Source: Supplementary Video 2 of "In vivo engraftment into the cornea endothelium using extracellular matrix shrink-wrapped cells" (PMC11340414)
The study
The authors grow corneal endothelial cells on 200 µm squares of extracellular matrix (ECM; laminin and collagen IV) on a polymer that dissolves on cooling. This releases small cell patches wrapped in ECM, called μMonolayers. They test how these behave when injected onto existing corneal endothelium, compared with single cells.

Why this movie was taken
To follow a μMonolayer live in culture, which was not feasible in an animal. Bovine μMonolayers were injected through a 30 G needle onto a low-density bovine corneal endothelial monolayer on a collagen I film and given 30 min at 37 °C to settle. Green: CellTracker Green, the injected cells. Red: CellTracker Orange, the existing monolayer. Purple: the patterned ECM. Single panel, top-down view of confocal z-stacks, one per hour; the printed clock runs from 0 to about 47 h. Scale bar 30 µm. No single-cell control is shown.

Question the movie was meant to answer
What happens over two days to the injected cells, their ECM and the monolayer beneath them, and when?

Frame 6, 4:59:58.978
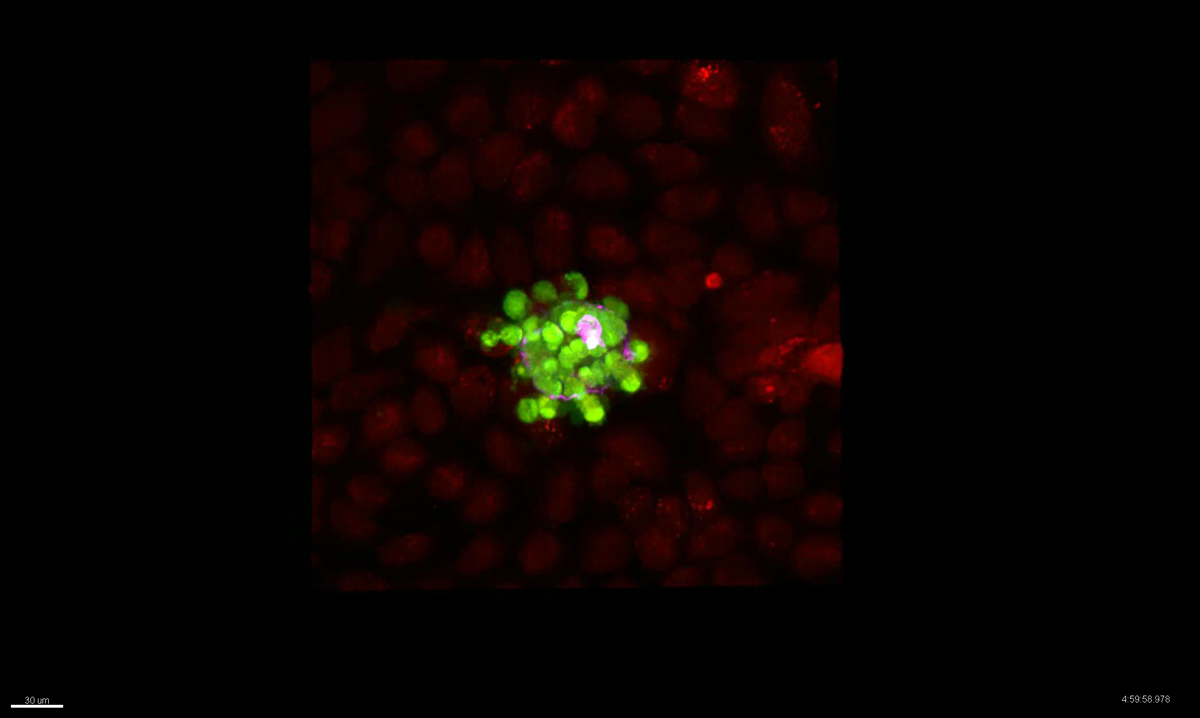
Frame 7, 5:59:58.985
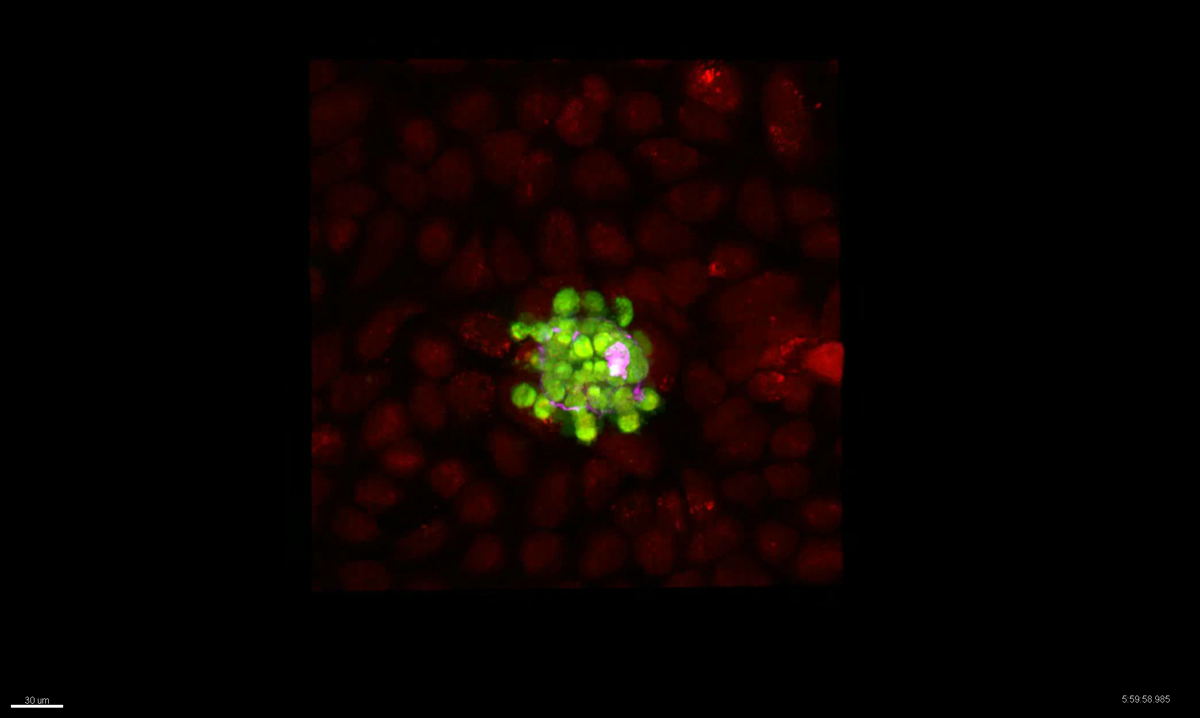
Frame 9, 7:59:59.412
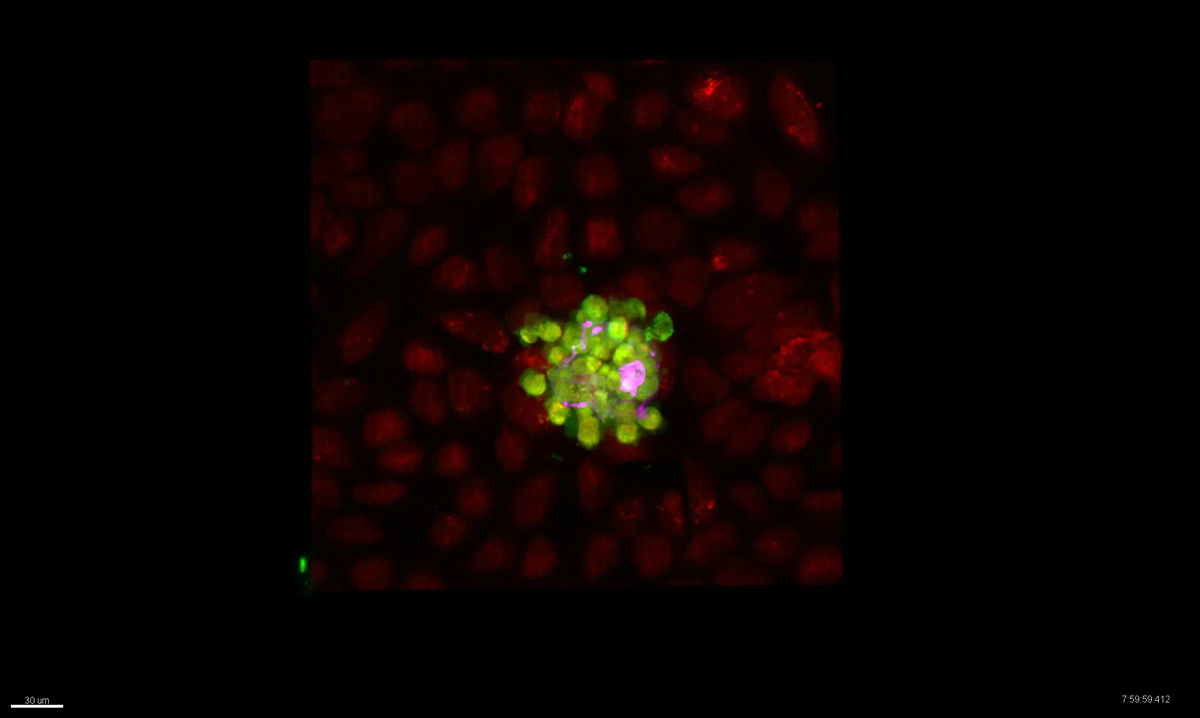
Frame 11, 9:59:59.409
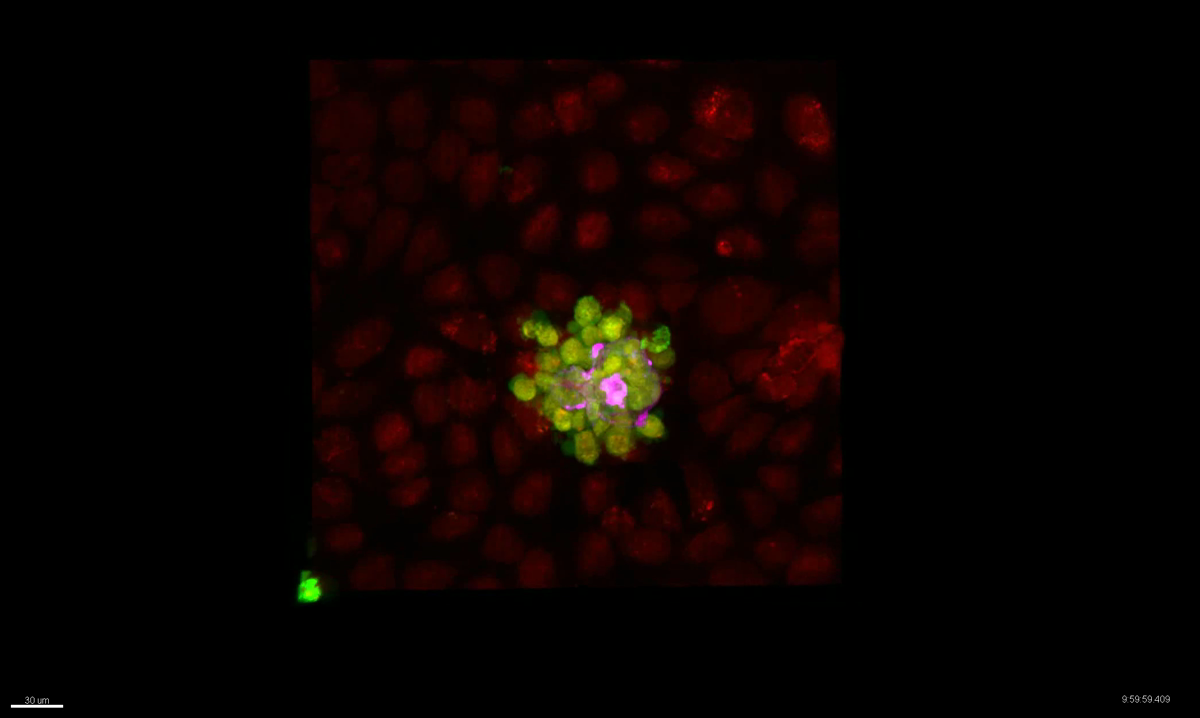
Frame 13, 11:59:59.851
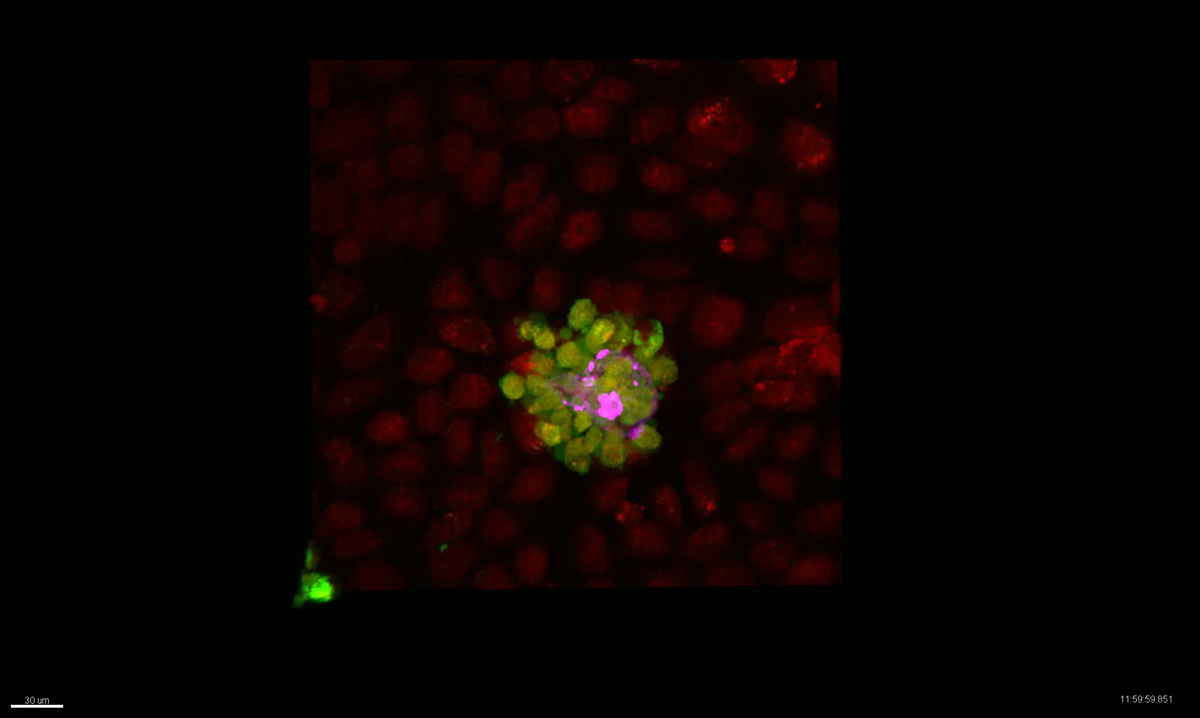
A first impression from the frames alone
The most damaged-looking injected cell fails to gain CellTracker Orange while its neighbours do. Seen: from about frame 9 most injected cells shift to a mixed CellTracker Green plus Orange signal, but the mottled crescent cell stays almost purely CellTracker Green to the end, although it shares the same medium, cluster and optical path. Small detached globules beside the margin (about frames 16-23) are also Orange-poor. The summary called the Orange gain nearly uniform and listed stress autofluorescence as an option. Inference: if autofluorescence of stressed cells were the cause, this cell should be the most Orange. Its exclusion points instead to a process that needs a living or connected cell, such as endocytosis of shed dye or transfer through gap junctions. Established: corneal endothelial cells are normally coupled by gap junctions, and some small thiol-dye conjugates can pass through them. Orange-filled cells are therefore not automatically resident cells.

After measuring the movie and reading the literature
One mottled cell misses its neighbours' orange gain
In one cluster of green-labelled injected eye cells the orange signal roughly doubles within about ten hours, but one mottled cell, many small green bubbles and a second cluster at the image edge stay much less orange, and the movie cannot show whether the orange is dye from the cells beneath or a change inside the cluster.

The injected cluster starts almost purely green. Between about 3 and 10 h its displayed red doubles, from 44 at frame 2 to 96 at frame 9, while the residents stay level. One mottled marginal cell (n = 1, one specimen) does not share this. Its red lies below green-matched margin in 43 of 43 frames, slightly at frame 6 (59 vs 65) and strongly at frame 10 (60 vs 103). The side view, of the same specimen, agrees in 38 of 38 frames, four of them with a drifting mask.

Limits come first. An attempt to follow neighbouring cells one by one failed: no neighbour could be linked from frame 6 to 10, and of three linked from 7 to 9 two rose and one fell. The gain is therefore established for the cluster and not cell by cell. The mottled cell is not almost purely green, its absolute red is often mid-ranking (7 of 16 segments at frame 13), and the late gap nearly closes. Slow loss of green and overlap explain part of its appearance. Its identity before frame 6 is inferred from the rotation of the cluster.

The first reader argued that stress fluorescence should make the most damaged cell the most Orange, so a living, connected recipient must be needed. The data do not decide this. The cell may be a corpse, unable to develop such fluorescence. One blebbing cell has an Orange body, while blebs and globules are green only, as low as red 6 at green 87. This excludes plain bleed-through and suggests a signal held in the cell body. A second injected cluster, at the edge from frame 9, stays Orange-poor: 43 against 68 at matched green at frame 40, with normal residents beside it. Shared medium is therefore not sufficient. Neither is time under the scan: 8-12 frames after entry its red/green is 0.44-0.50 against 0.70-0.89 in the main cluster, which counts against a simple light-dose account unless the edge received less light.

Gap-junction transfer is the weakest transfer route: the top layer gains as well, cluster red exceeds resident red, and no clear Green appears in residents to frame 17 (later values unresolved). A coculture study found no CellTracker Green transfer at 4 h. Stress fluorescence (about 38%) and uptake of shed dye (about 30%) remain close.

Fig. 5a shows both the mottled cell and the edge cluster without comment. What is left is modest: in this movie yellow does not by itself identify a resident cell. A green-only cluster on an unlabelled sheet, scanned and unscanned, with a viability dye, would decide.

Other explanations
(a) Uptake of Orange shed by residents, needing a live recipient: about 30%. For: flat signal in the mottled cell, exclusion from blebs, late red puncta. Against: edge cluster in the same medium stays near resident red; resident Orange near the cluster does not visibly fall (near 48-53, far 50-52 at f8-15); recipients exceed donors in display, though thin donors may be under-read.
(b) Slower green loss plus overlap in projection, with little true difference in Orange: about 15%. For: absolute R often mid-rank, late gap small. Against: green-matched R lower in 43 of 43 frames; side view agrees.
(c) Gap-junction transfer from residents: about 7%. Against: no clear Green gain in residents (near 2.8-3.9, far 2.1-2.5 at f3-17), but near values of 4-13 after f17, probably dim injected cells outside the mask, were not resolved; top layer gains; one coculture found no CMFDA transfer at 4 h. 
(d) Codec, saturation or display: about 5%. Ringing at the cell edge and saturated green at f1-4 are real, but both renderings agree.
Remainder (about 5%): other.

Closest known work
Nearest opened: PMC4175751 (passages). MSC layered on a CMFDA/calcein-labelled HL-1 sheet gained calcein in 23% at 4 h and 99.8% at 20 h; CMFDA, called gap-junction impermeant, 0 at 4 h and under 9% at 20 h. Same: cells layered on a labelled sheet gain label to a dye-dependent degree. Differs: flow cytometry, no CellTracker Orange, other cells, no damaged-cell exception. Left as new: one imaged cell in one corneal endothelial cluster that lacks the gain, plus Orange-free blebs and an Orange-poor second cluster; no mechanism.
PMC13030966 (passages): MitoTracker reaches neurons from astrocytes and conditioned medium without mitochondria; same warning, other dye.
PMC3484967 (passages): contact-dependent GFP/quantum-dot transfer correlates with recipient viability; viability is read as the consequence there.
PMC6593614 (passages): CMFDA alters MSC metabolism and morphology; nothing on transfer found.
PMC4575167, PMC4493561, PMC7405548 (abstracts only): green-to-red photoconversion of GFP-type proteins, not of CellTracker Green.
Seven searches (the first version wrongly said ten) found no paper on Orange gain by injected corneal endothelial cells.

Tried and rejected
Per-cell tracking of neighbours through the rise: failed (0 chains f6-10; 2 of 3 rise f7-9), so no per-cell gain is claimed. Green bleed-through as the cause: rejected by globules. Global red gain: residents steady after f1; duplicate frames: none found. Edge shading as cause of the low-Orange edge cluster: residents beside it are normally red. Light dose by equal elapsed time: came out against. Mottling as a general predictor: no correlation. Reciprocal Green: none clear to f17, unresolved later. ECM pseudocolour: blue pixels masked. Late top-view values (f35 on) and side-view f11-14 are not relied on.

